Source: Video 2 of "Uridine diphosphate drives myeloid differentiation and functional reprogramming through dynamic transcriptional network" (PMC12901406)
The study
The authors add UDP, an extracellular nucleotide, to human peripheral blood mononuclear cells (PBMCs) from healthy donors and test its effects on proliferation, differentiation, uptake of bacteria and of dead cells, and gene expression.

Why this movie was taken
It is part of the bacterial phagocytosis assay. PBMCs were pretreated with 100 µM UDP for 2 h, then mixed with DH5α E. coli expressing red fluorescent protein (red) and moved at once to a live-cell microscope (Leica Thunder, 20X, 37°C, 5% CO2). The grey image appears to be transmitted light. Single panel; the text describes a 90 min time-lapse, so about 20 s per frame if evenly spaced (inferred; no clock is printed). Scale bar 50 µm. The untreated comparison is a separate file.

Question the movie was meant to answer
Does the red bacterial signal associated with the PBMCs change over time in the presence of UDP, and if so when and where?

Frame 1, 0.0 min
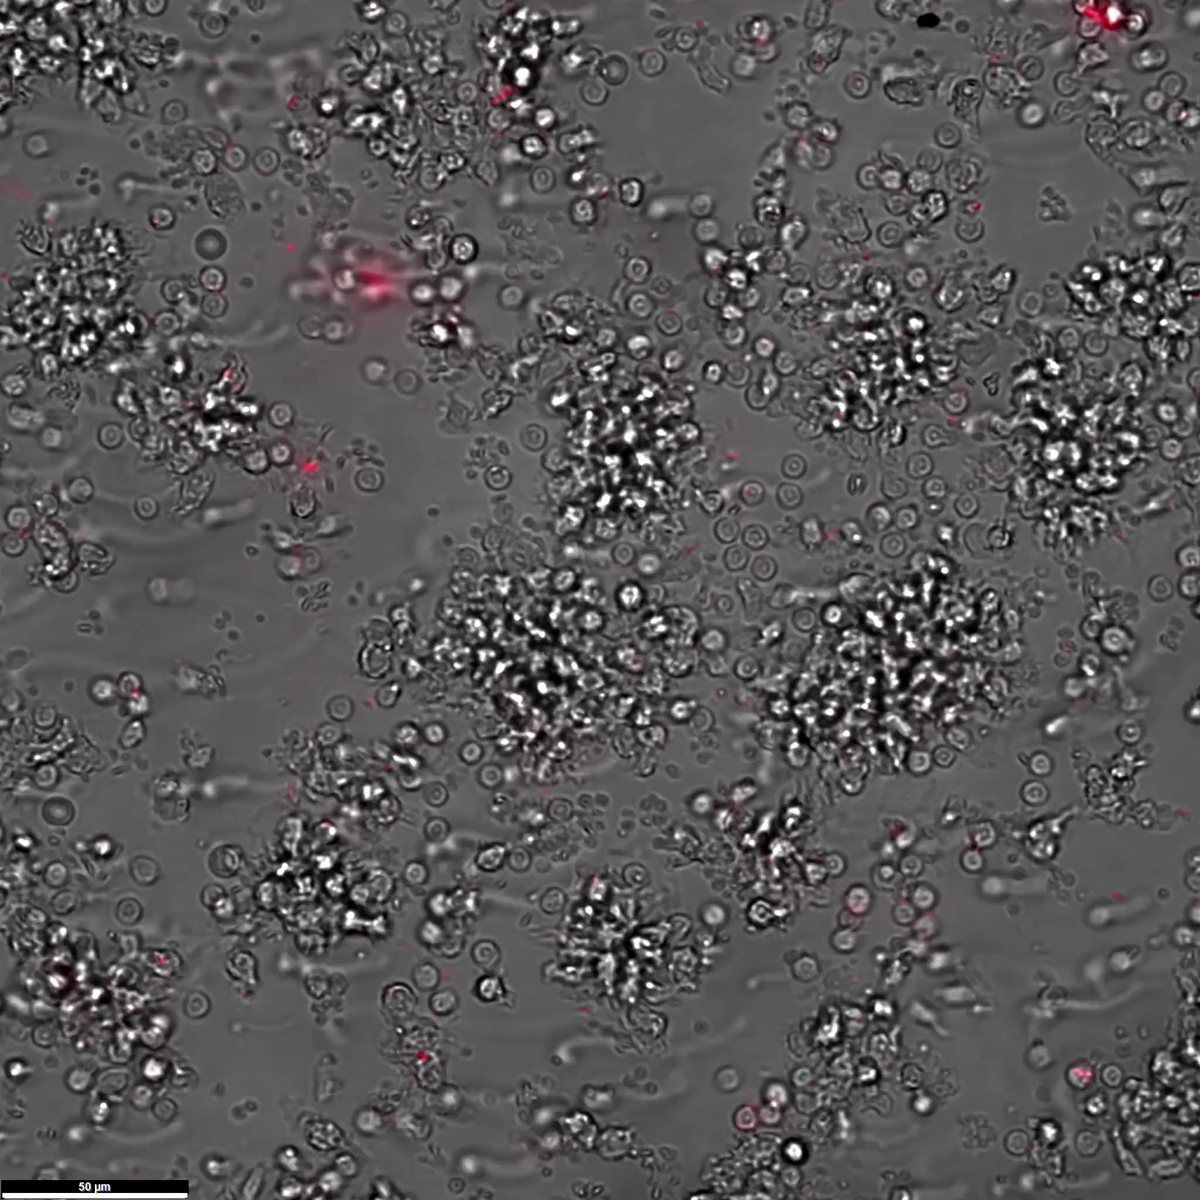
The culture is a mixed human blood mononuclear population: lymphocytes, which normally dominate and take up few bacteria, and monocytes, the main phagocytes. Monocytes recognise bacteria through pattern-recognition receptors, or complement and Fc receptors if the bacteria are opsonised, then wrap them in actin-driven membrane and seal them into phagosomes that mature by fusing with lysosomes. Extracellular UDP is known from other work to act on P2Y6, a G protein-coupled receptor through which it provokes phagocytosis by microglia (PMC4336556); the experiment asks whether two hours of UDP leaves these cells collecting RFP-expressing E. coli.

At the start, the cells are already gathered into aggregates roughly 40–75 µm across, with single round cells of about 7 µm between them, a size that fits lymphocytes. The irregular, spread cells at aggregate edges are probably monocytes, and the tiny discs in small groups probably platelets. Bacterial contact has barely begun: RFP appears as sparse rods and specks in the medium or beside cells, plus a few brighter patches, one blurred and so probably a bacterial clump out of focus. The large aggregates carry almost no RFP, giving a low baseline. Overlap with a cell cannot yet distinguish attachment from engulfment.

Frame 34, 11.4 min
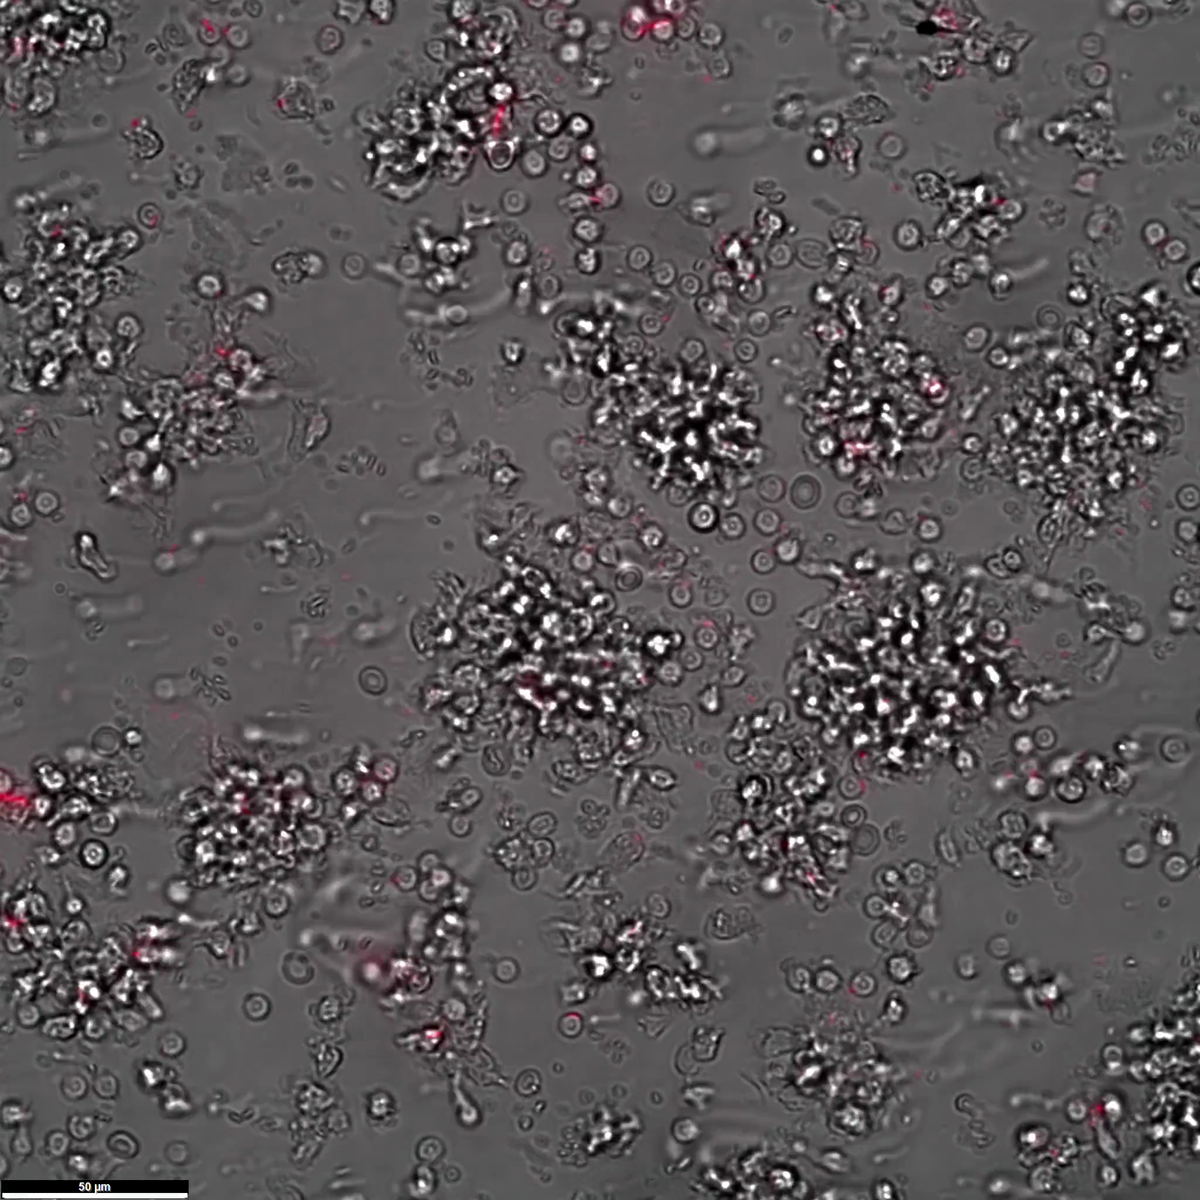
The cells are starting to collect bacteria, and the aggregates that were almost free of RFP now carry it. From about 7.6 min, RFP spots persist within the large central aggregate and along the edges of a neighbouring one, and by 11.4 min other clusters have them too. Free E. coli probably reach the cells by settling and drifting in the medium, where the blurred streaks suggest loose cells are also moving, and then stick to the surface of monocytes. Engulfment can take only minutes in phagocytes, so some bacteria may already be inside, but these images cannot separate that from adhesion or trapping between cells.

Not every contact holds: a bright bacteria-rich group lay over a small aggregate at 2–4 min, but most of its signal had gone from there by 5.5 min. Meanwhile one central aggregate tightened into a rounder, denser cluster, probably through continued cell–cell adhesion and crawling, while a smaller one lower in the field thinned. Without the untreated culture, none of this can be credited to UDP.

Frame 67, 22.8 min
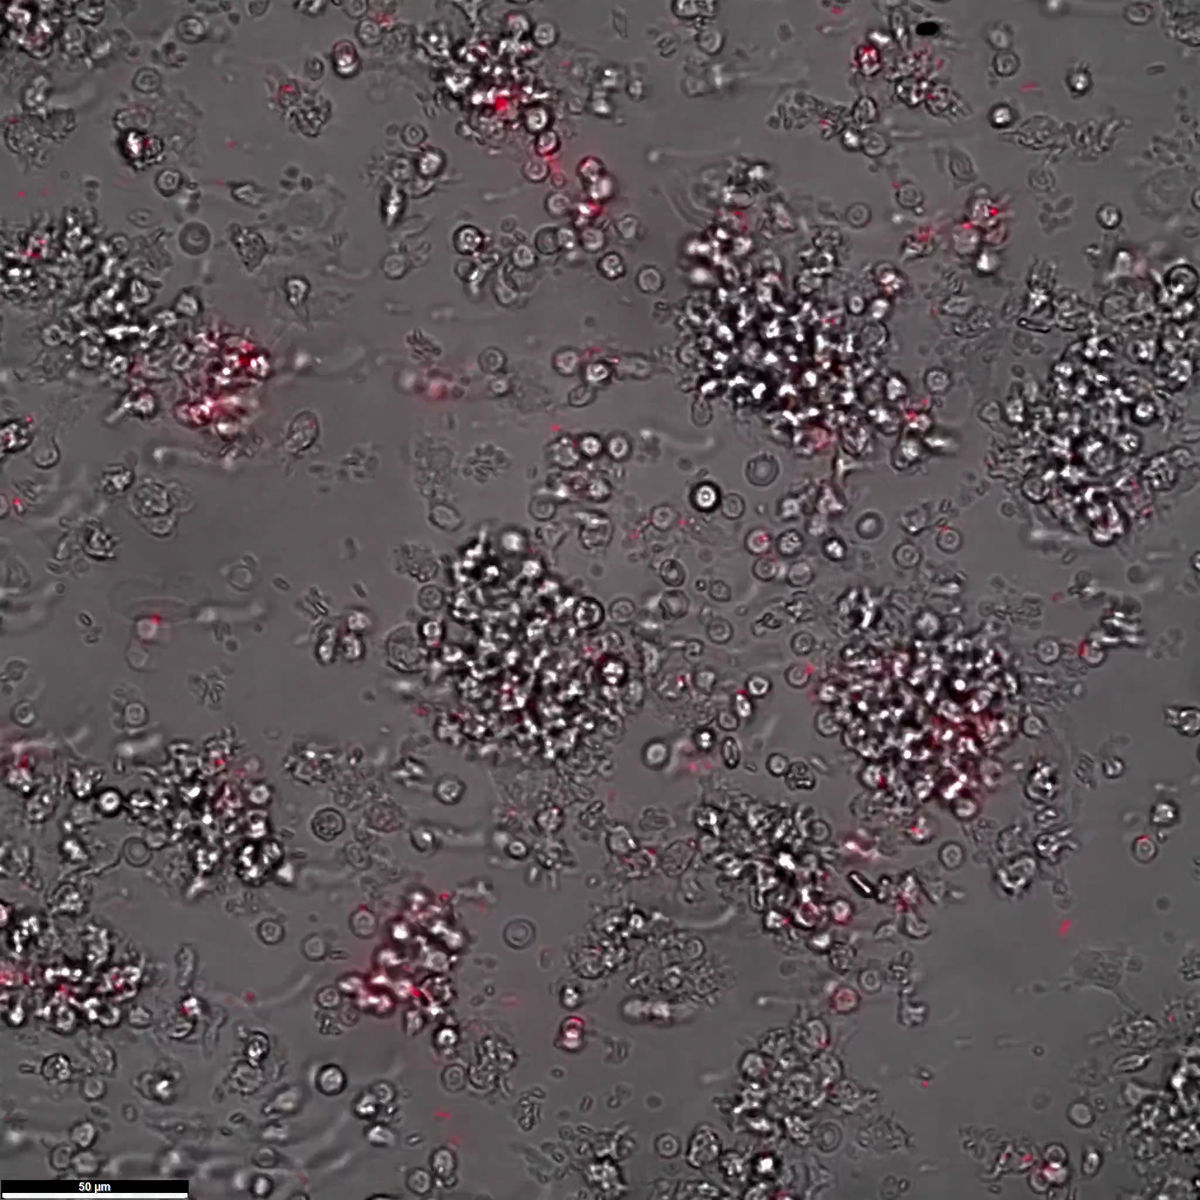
The cell aggregates are joining and gathering bacteria in groups as well as one by one. Two neighbours in the upper centre-right, separate until about 15 min, met by 17 min and then packed into one mass. Adhesion between cells probably holds them together, while drift, crawling or contraction could have closed the gap. The smaller partner already carried RFP-positive bacteria, which stayed mainly on its side, so merging brings bacteria into a larger aggregate without any new uptake.

The large aggregate to the lower right gained RFP at its outer edge from about 15 min, and the signal was stronger there by 22.8 min; a small left-hand cluster has held RFP since about 13 min. These lasting signals fit firm attachment, with engulfment possible. At lower centre-left, by contrast, load moved between groups: a small rosette of RFP-loaded cells rested beside the lower-left aggregate from about 16 min, shifted away at 20 min and joined a standing column of cells within a frame or two. From 20.7 min that column wobbled and blurred, so it was probably held only loosely to the dish. The handover moved bacteria already bound to cells and needed no new capture. Uptake is uneven: many single round cells, probably lymphocytes, still carry no RFP.

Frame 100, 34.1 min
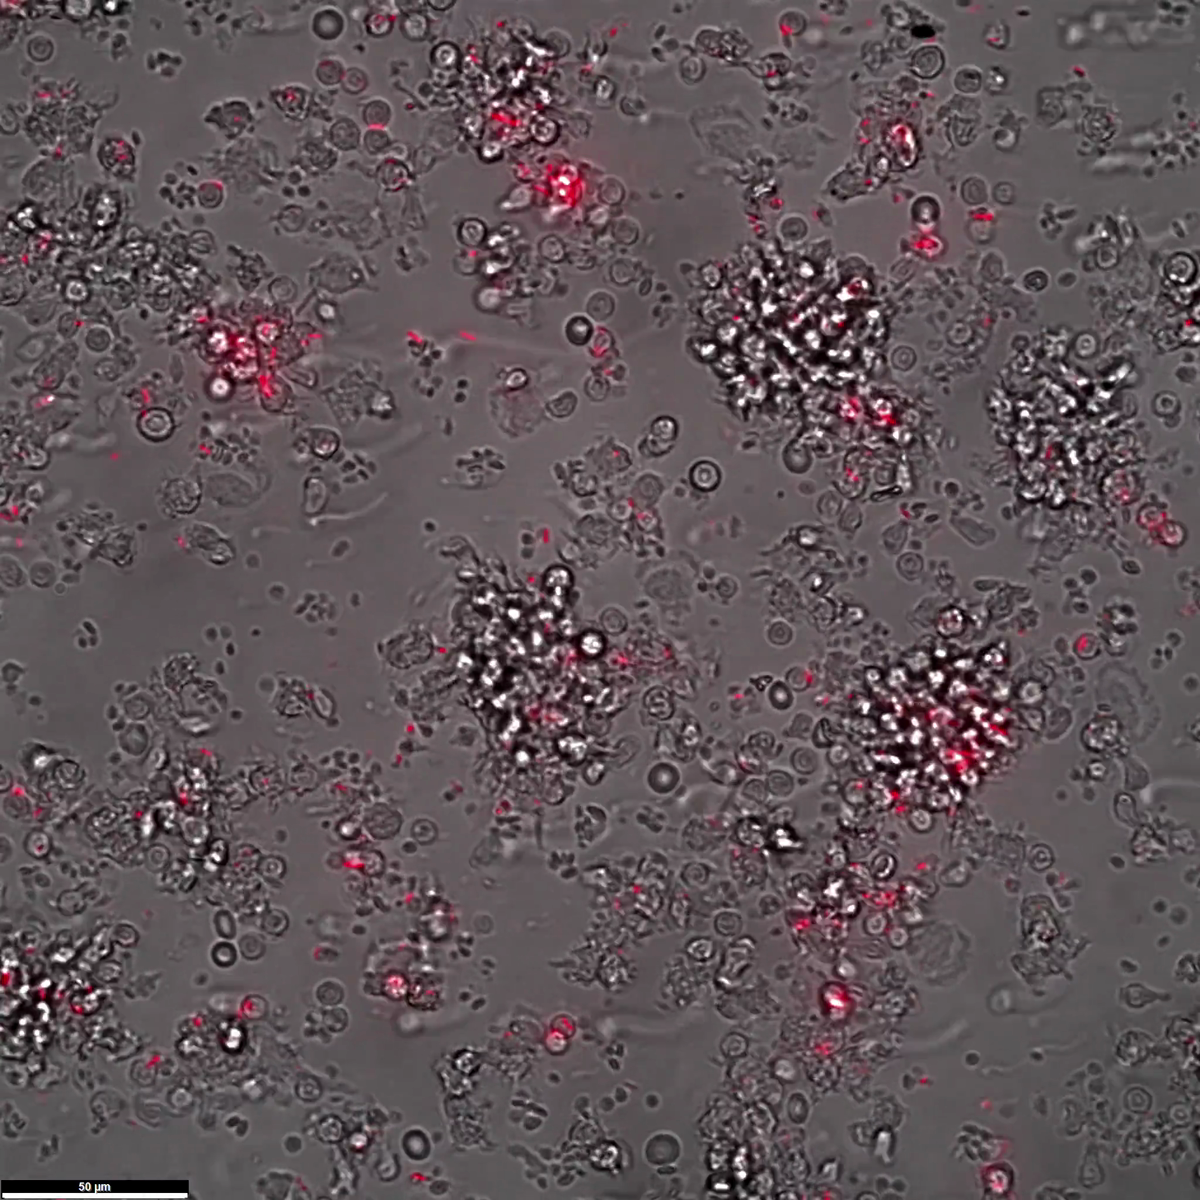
The cells are now sorting firm bacterial contacts from loose ones, while several aggregates loosen. The wobbling column at lower centre-left lost nearly all its RFP between 23.8 and 24.1 min, then dwindled to a few cells. A loss within about 20 s means that the loaded cells came away together; digestion would be slower. The left-hand cluster did the same on a smaller scale: its lower half blurred at 32.8 min and was gone by 33.1 min, uncovering a rosette of probable platelets and a flat spread cell on the dish, while its upper half kept its bacteria. By contrast, the lower-right aggregate kept its RFP throughout, and the lower edge of the merged upper aggregate gained a brighter, lasting patch. Stable binding, probably with some engulfment by monocytes, would explain this.

Aggregate adhesion is also selective: an upper arm of the merged mass blurred at 24.8 min and was gone by 26.6 min, probably detached, while the aggregate near the lower centre broke into smaller groups. The central one has a smaller dense core, through cell loss, spreading or compaction. More small groups and single cells carry RFP, and one pair held it all interval, but bacteria may still be outside them.

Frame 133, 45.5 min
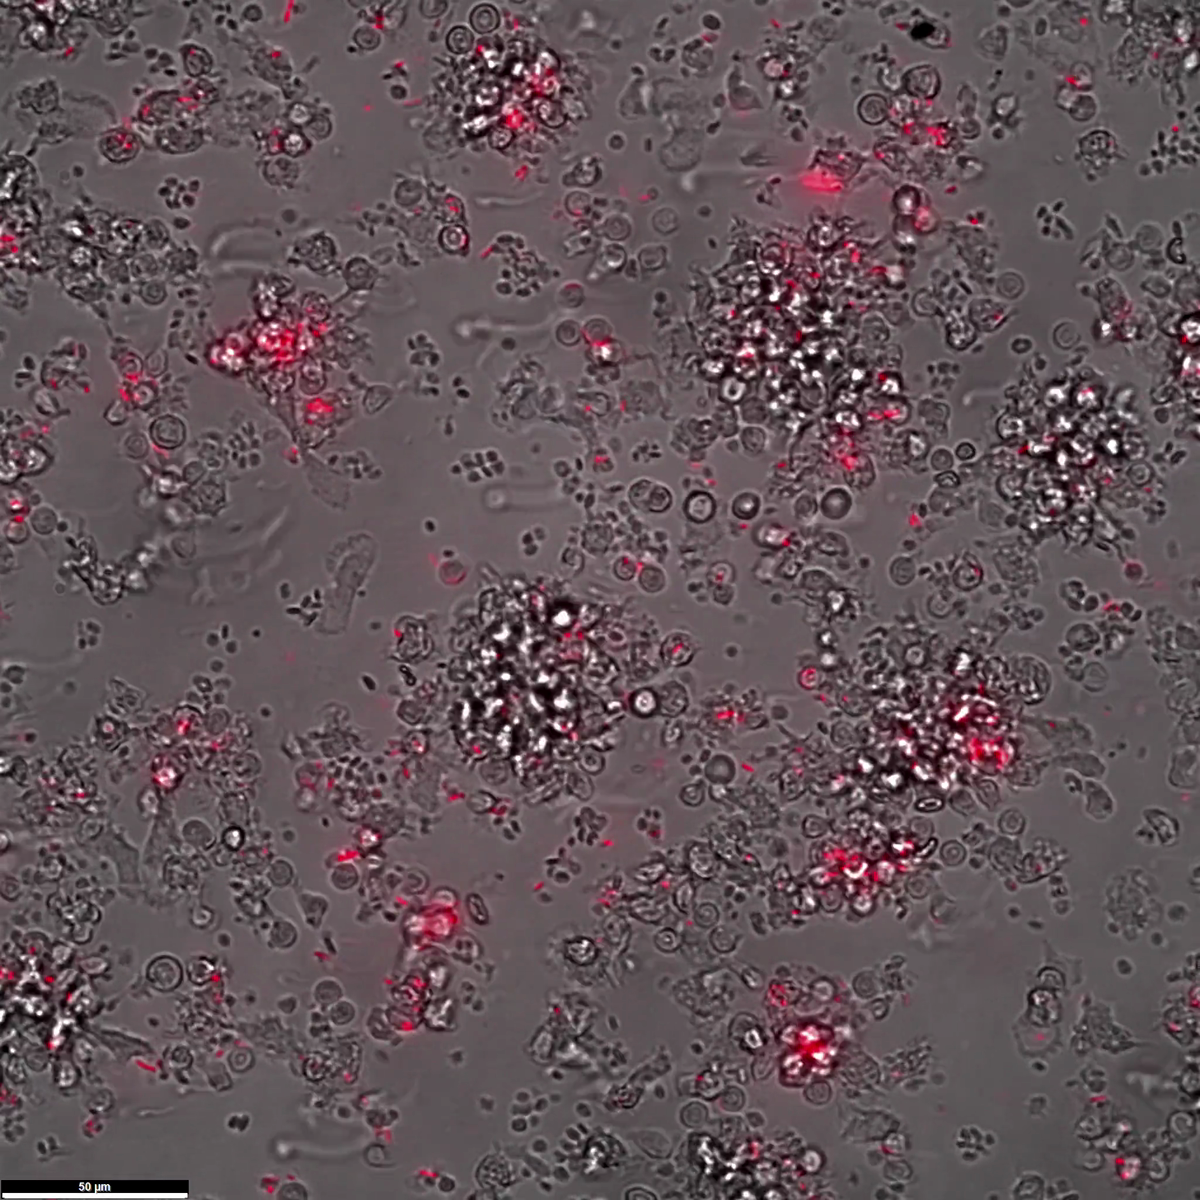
Small groups of cells are becoming the most heavily loaded sites, and loading does not follow aggregate size. Below the lower-right aggregate, one RFP-bright cell at 34.1 min had become a compact, bright group by about 38 min and stayed so. That is too fast for *E. coli* division, which takes about 20 min at best, so already loaded cells or bacterial clumps probably joined it; several blurred RFP-rich groups drifted through nearby. The neighbouring cluster just above gained RFP by 35.9 min and kept it, fitting firm binding by monocytes with possible engulfment.

Retention still varies: the bright group beneath the top aggregate had left by 35.9 min, while the left-hand cluster kept its load. The large central aggregate stays sparsely labelled, perhaps because it holds few phagocytes or its packing limits access. The lower-right aggregate loosened on its inner side but kept RFP at its outer edge. Free rods remain, so bacteria are not yet exhausted.

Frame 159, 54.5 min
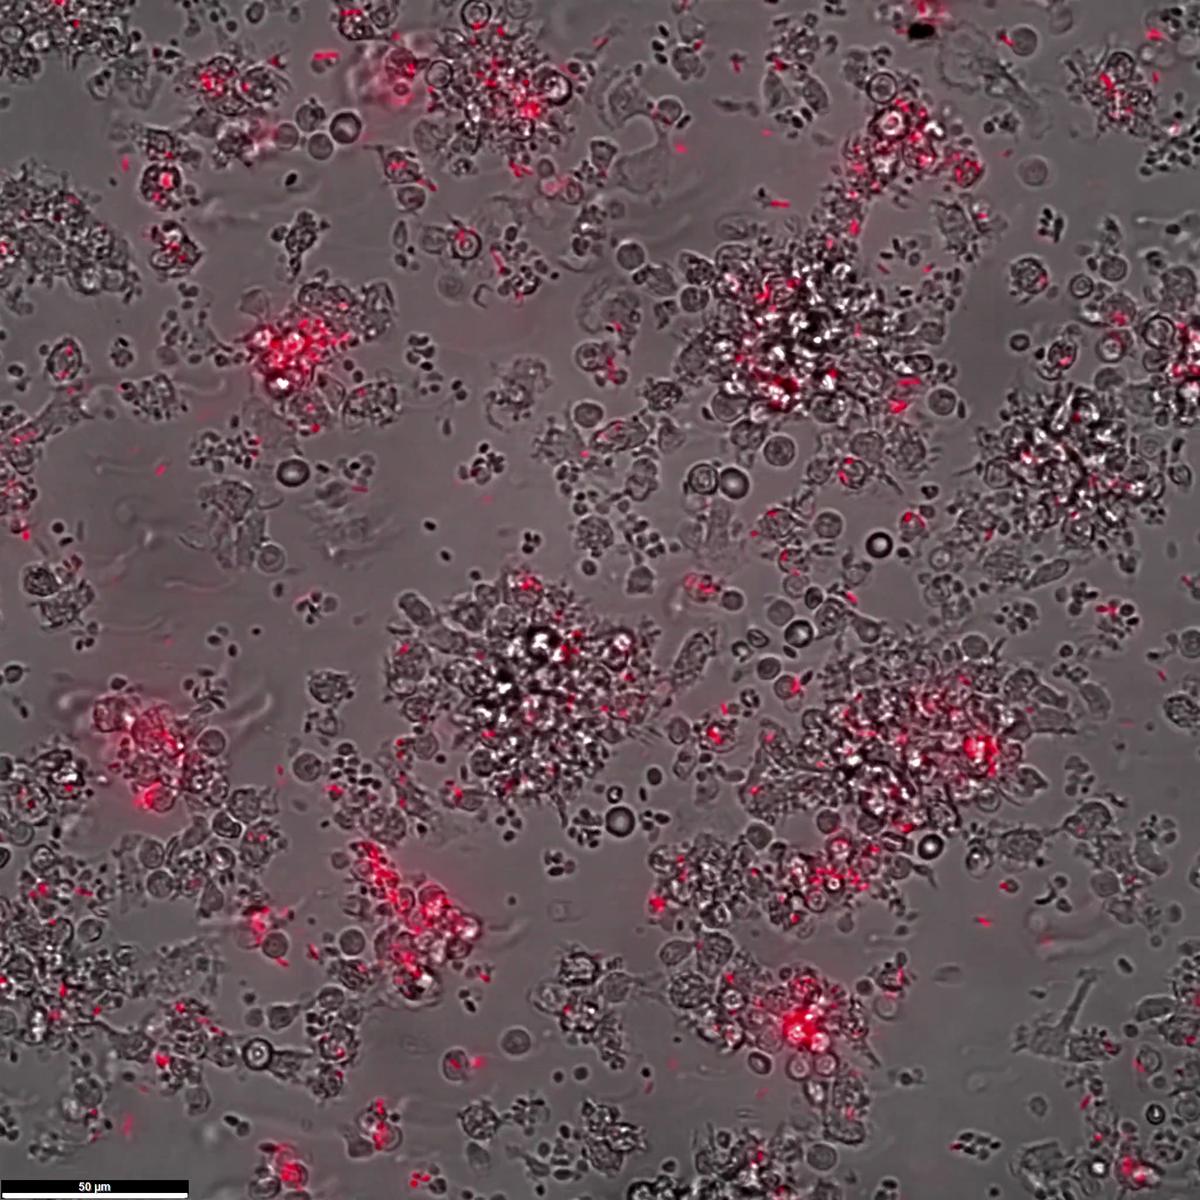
Small RFP-loaded groups of cells are now joining, so bacterial signal becomes concentrated partly by cell adhesion rather than new capture. Below and left of the central aggregate, three separate loaded groups persisted to about 51 min, then closed up into one elongated cluster by 54.5 min. The upper group brightened from 48.6 min and stretched into a strand by 53.1 min, perhaps bacteria clumped along a cell surface. Crawling or adhesive contraction could have drawn the groups together, with drift helping.

The loaded group above the merged upper aggregate, labelled since before 36 min, has stayed and reached out: from about 51 min a chain of cells, some with RFP, formed between the two, and by 54.5 min it bridged the gap. Its bacteria persist through this stretching, which fits stable attachment. In contrast, a blurred RFP-rich mass beside the joining groups at 50 min was gone by 51.4 min, and the haze newly over the left-hand lower cluster may prove equally transient.

The central aggregate broadened as cells gathered or spread at its rim, yet remains sparsely labelled. Its lower contrast could be partly focus. Engulfment is still unresolved.

